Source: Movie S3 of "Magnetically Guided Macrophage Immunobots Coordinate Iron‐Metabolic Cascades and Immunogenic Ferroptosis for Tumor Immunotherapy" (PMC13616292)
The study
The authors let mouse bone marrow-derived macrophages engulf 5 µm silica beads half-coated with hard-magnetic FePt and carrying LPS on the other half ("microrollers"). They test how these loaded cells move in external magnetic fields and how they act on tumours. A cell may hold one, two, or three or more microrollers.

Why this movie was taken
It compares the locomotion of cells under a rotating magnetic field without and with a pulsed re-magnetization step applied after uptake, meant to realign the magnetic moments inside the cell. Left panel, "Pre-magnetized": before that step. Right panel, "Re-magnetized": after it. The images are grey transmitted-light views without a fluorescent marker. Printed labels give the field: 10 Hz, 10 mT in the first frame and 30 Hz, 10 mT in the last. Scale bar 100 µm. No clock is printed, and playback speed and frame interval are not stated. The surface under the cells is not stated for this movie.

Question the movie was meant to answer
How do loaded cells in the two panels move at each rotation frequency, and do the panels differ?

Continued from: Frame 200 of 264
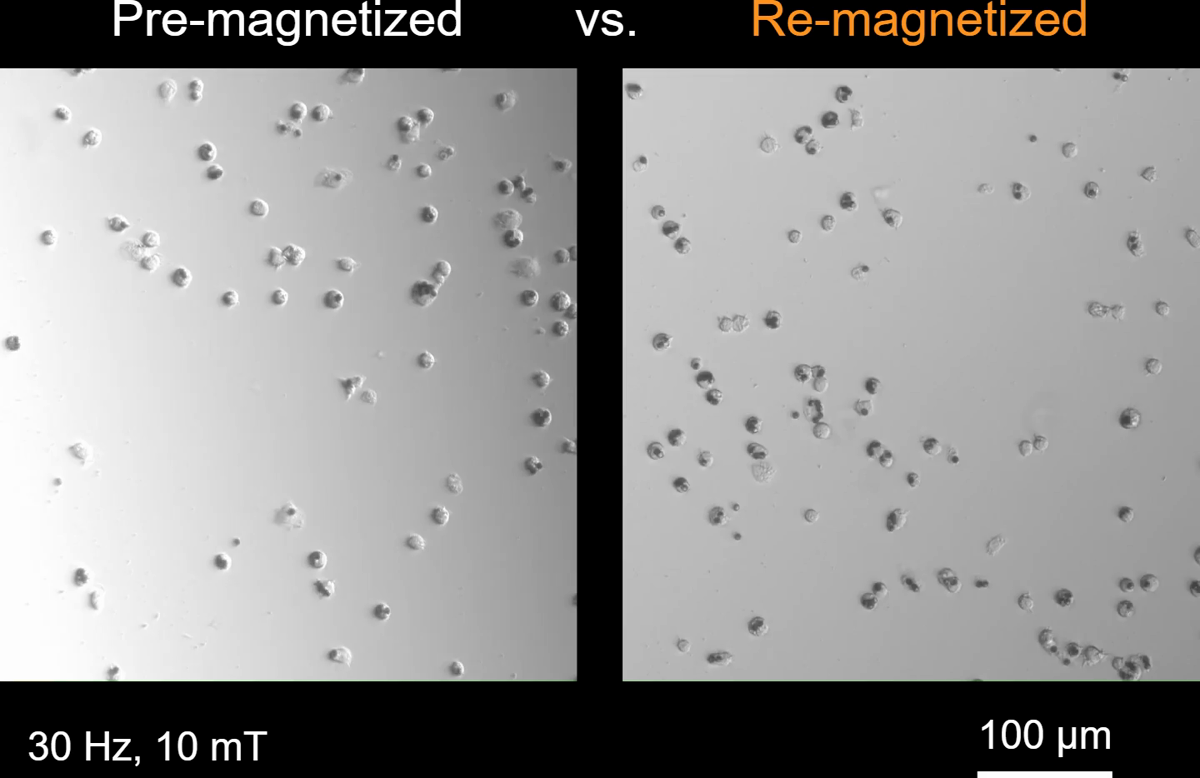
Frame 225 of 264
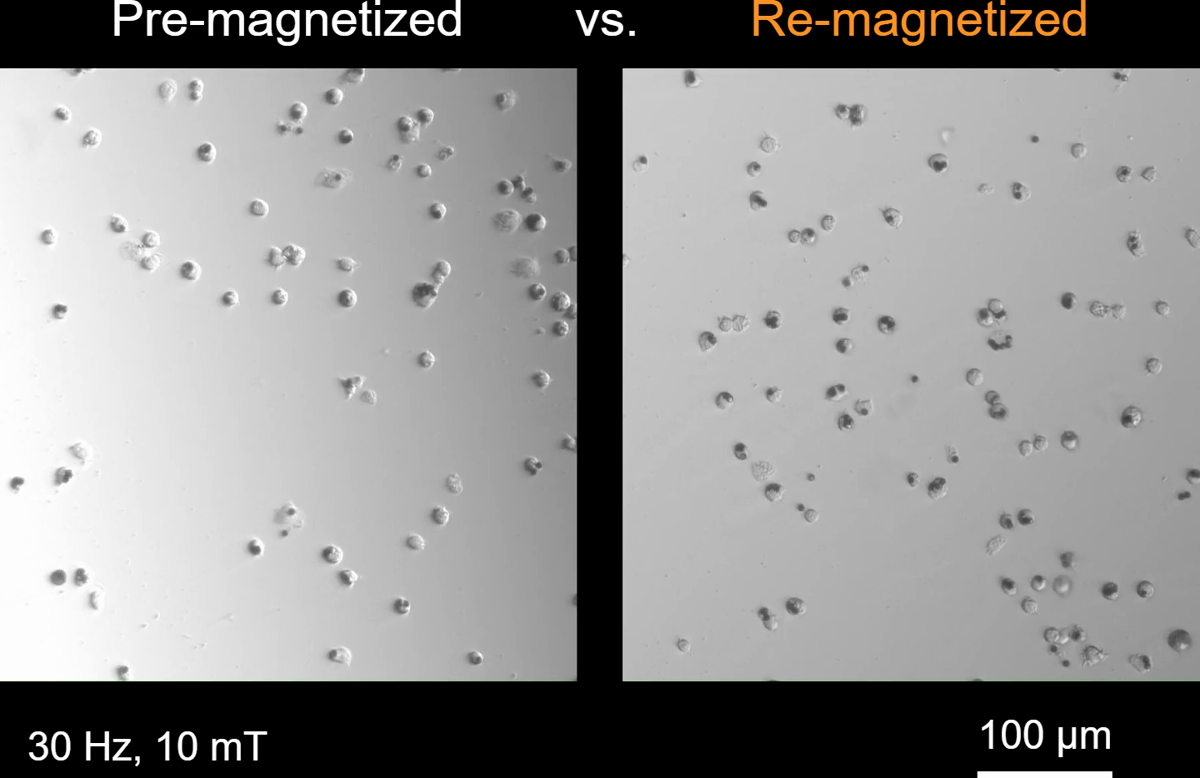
The re-magnetized macrophages still roll at 30 Hz, but their travel no longer rises with frequency. Their footage barely advances until about frame 207; in the 18 frames after that, free microrollers cover about 50 µm, or 2.8 µm per frame against 2.1 at 20 Hz, so the beads still speed up. Cells do not: many cover about 60–150 µm and a slower group 30–55 µm, no faster per frame than at 20 Hz. Loaded cells, larger and more dragged or more adhesive, are therefore probably slipping or losing step before bare beads do, although many of these cells are new to the field.

Most pre-magnetized movers manage only 6–27 µm, and one loaded cell apparently leaves its stationary partner and covers about 100 µm. The view is mirrored yet travel keeps the same apparent direction, so rolling has reversed relative to anchored neighbours, as a reversed field would cause. A free bead there first rolls about 3.5 µm per frame, then stalls against the margin of a flattened cell, which apparently catches it.

One re-magnetized loaded cell tows a pale partner about 140 µm as the two turn around each other. Another pale cell travels about 120 µm, at first beside a loaded body, so paleness is not proof of an unloaded cell. A further roller passes a pale pair without dislodging it, again showing that anchorage outweighs brief contact.

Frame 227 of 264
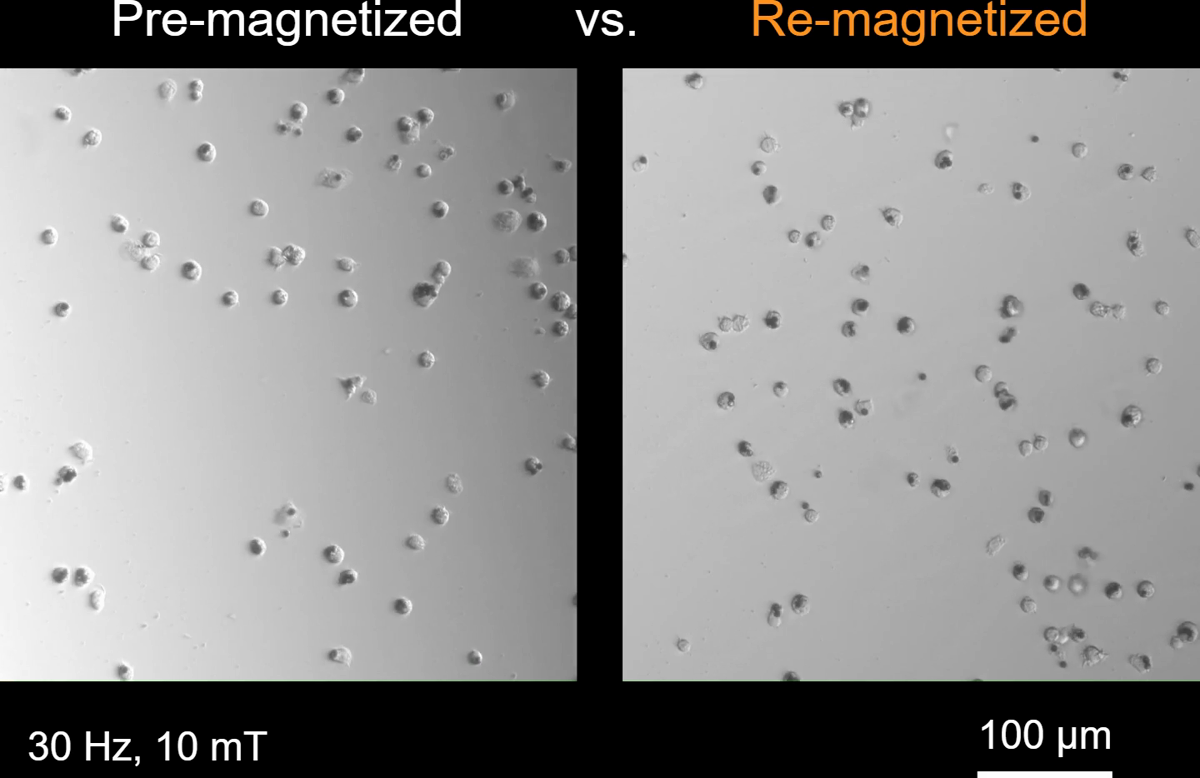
The re-magnetized macrophages still convert rotation into travel at 30 Hz. Over this short stretch most movers advance about 3–13 µm, while free microrollers cover about 3–6 µm. Large and small steps alternate here in cells and beads alike, so the smaller second step reflects uneven sampling of a continuing motion rather than a pause or cells gripping the surface.

Most pre-magnetized cells move only about 1–3 µm, one about 6 µm, yet several change their inclusion pattern almost in place. Torque thus reaches these beads, but it is lost as the cell slips or the cargo turns inside it. One ragged cell changes its whole outline along with its inclusions, so there at least the body itself probably turns and slips.

One re-magnetized loaded pair keeps advancing while swinging from lying along the travel direction to across it, perhaps allowing both cells to roll abreast. A pale, blurred cell travels about 12 µm beside moving neighbours; it may sit above the focal plane, weakly attached and carried along.

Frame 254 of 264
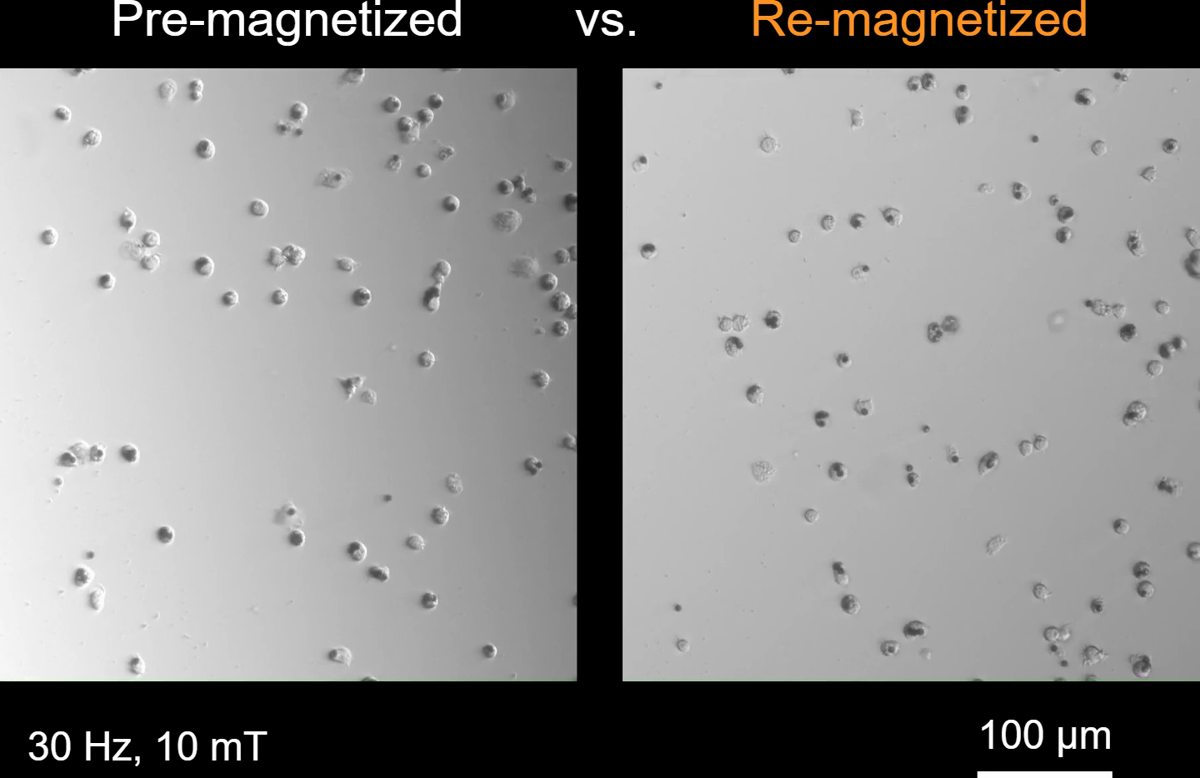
The re-magnetized macrophages roll steadily on at 30 Hz, but they separate into two groups. About half of the movers cover 80–175 µm, close to the faster cells at 20 Hz, while the rest manage only about 15–60 µm. Free microrollers meanwhile cover about 80–87 µm against about 55 µm at 20 Hz, so the beads keep step and the cells do not gain. Most of the slower cells are now outrun by bare beads, which suggests slip at the surface, slip of cargo inside the cell, or partial adhesion. One loaded pair turns around itself while advancing about 90 µm.

A mixed cluster of dark and pale cells meets an anchored pale pair, passes over or against it with some members blurring out of focus, then moves on. It probably climbs, held together by cell contact or magnetic attraction. The pair stays put, as does a stuck bead passed by another roller.

Most pre-magnetized cells move under 30 µm, but a few in the lower group roll about 40–85 µm, one leaving a loaded neighbour behind. The free bead caught at the flattened cell slides round its margin, breaks away and rolls about 80 µm in all, so contact with a spread macrophage holds it only briefly. Its pace matches the beads among re-magnetized cells and again points to weaker net moments or poorer torque transfer inside cells, with adhesion still a possible contributor.

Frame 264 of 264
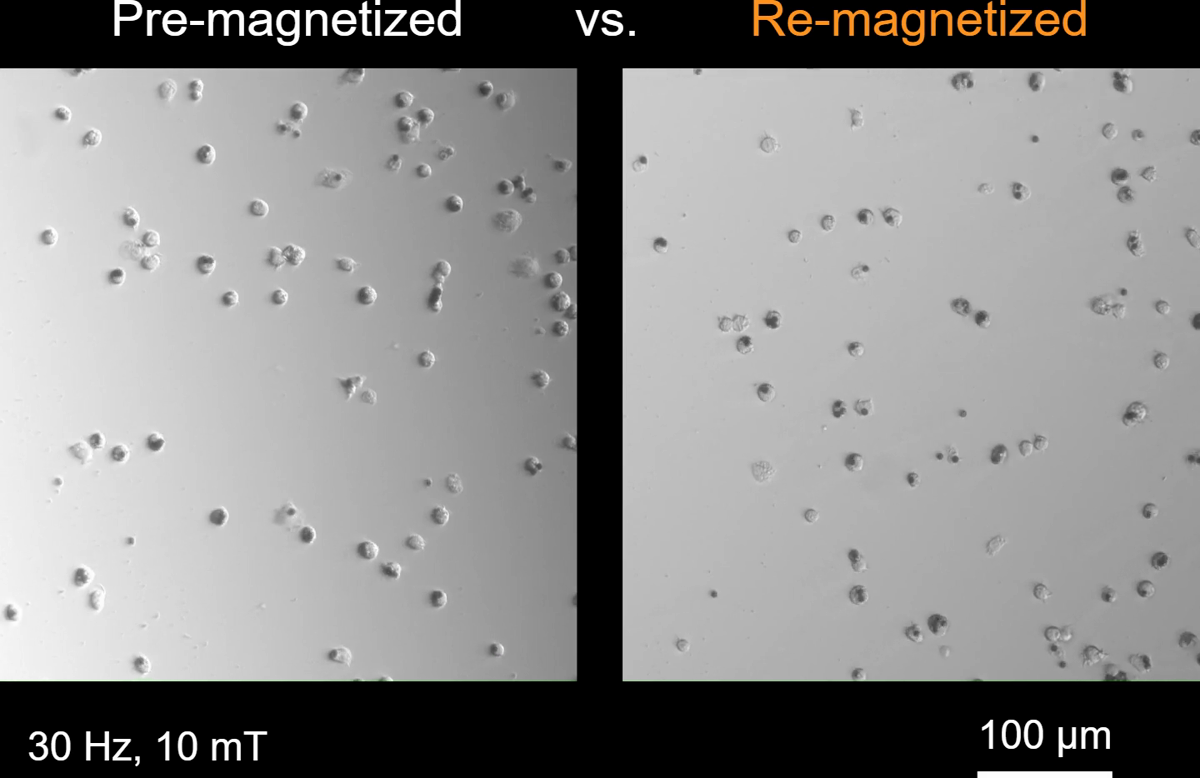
The re-magnetized macrophages finish still rolling at 30 Hz, but speeds vary widely: several loaded cells cover about 40–60 µm, while many manage only 9–28 µm. Pre-magnetized movers mostly cover 6–10 µm, a few about 18–25 µm, and a few about 30–40 µm; one dark cell works past a pale neighbour that stays put. Free microrollers again match (about 24–33 µm), so weaker net moment or poorer torque transfer in pre-magnetized cells remains the best explanation, with bead number and adhesion unresolved.

A small body runs ahead of two dark re-magnetized cells and covers about 80 µm, far more than isolated beads, but its advantage shrinks as it pulls away. It is wider than a bare bead and has a pale rim, so it is probably a small loaded cell or cell fragment. A short-range hydrodynamic or magnetic push from the cells behind it would fit, but its own cargo could also make it fast.

A pale, out-of-focus cell moves about 32 µm without a visible partner until it meets an anchored pale pair. Local flow or hidden cargo could drive it.

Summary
Macrophages that have engulfed FePt-capped beads become rollers when magnetic torque on the cargo passes through phagosome and cytoskeleton to the whole cell, and contact with the surface turns rotation into travel. Adhesion, drag and slipping oppose this. No clock is printed, so times are frame numbers.

At 10 Hz (frames 53–125), round loaded cells in both panels travelled in one direction, mostly about 40–90 µm per observed stretch after re-magnetization, while many pre-magnetized movers covered 5–28 µm; an early pre-magnetized group rolled 55–115 µm before leaving view. At 20 Hz (frames 126–199), many re-magnetized cells covered roughly 85–190 µm per 27 frames, and one elongated body visibly turned end over end. At 30 Hz (frames 200–264), about half still covered 80–175 µm and the rest 15–60 µm. Free beads sped up at every step, so loaded cells fell behind the field first. Most pre-magnetized movers stayed slow throughout, although a minority rolled well. Matching the clips shows that one panel is mirrored at each cut and that rolling direction reversed relative to anchored cells, as reversed field rotation (or reversed playback) would produce. Anchored cells, some loaded, resisted both rotation and passing rollers. Most loaded cells stayed round.

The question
The movie answers this partly. The panels clearly differ: re-magnetized cells roll farther and more consistently at 10 Hz (frames 80–119), 20 Hz (126–199) and 30 Hz (207–264). Typical re-magnetized movers advance about 2.4, 3.3 and 2.4 µm per frame at 10, 20 and 30 Hz by the printed bar, perhaps 12% more at 30 Hz because that view is reduced; pre-magnetized movers stay near 0.8–1.2, with exceptions covering 110–130 µm per 27 frames at 20 Hz. Free microrollers advance about 1.1, 2.1 and 2.8–3.1 µm per frame, nearly in proportion to frequency, and match between panels at 20 and 30 Hz. Bare rollers in the paper's bead-only movie also about double their speed from 20 to 40 Hz at 10 mT, and other silica microrollers of about 5–50 µm did not step out up to 80 Hz [PMC10290129]. The beads and field are therefore not the limit; weaker net moments or poorer torque transfer inside cells, slip and adhesion are. Moment alignment itself is not visible, and bead number and adhesion are uncontrolled. Changing roller populations, held footage at several clip ends and unknown playback prevent true speeds or firm frequency comparisons.

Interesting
1. Some loaded cells stay anchored while others roll past, and several persist across cuts. Macrophages may differ in adhesion strength, perhaps with activation state. I am confident of the anchoring, not its cause. Label integrins and actin, count beads per cell, then test whether integrin blockade frees anchored cells.

2. Slow pre-magnetized cells change their inclusion pattern almost in place (frame 227). Beads may turn within the cytoplasm, or the whole cell may spin and slip; one ragged cell whose outline changes too favours spinning, at least there. I am moderately sure of the change, unsure which explanation is general. Track beads against membrane and nuclear labels at high speed, with and without actin disruption.

3. A loaded cell tows a pale partner about 140 µm as the two turn around each other (frame 225). Loaded macrophages might carry unloaded neighbours through cell adhesion, but the partner may hide a bead. I am confident they travel together, unsure why. Label beads and membranes, then disrupt cell–cell adhesion.

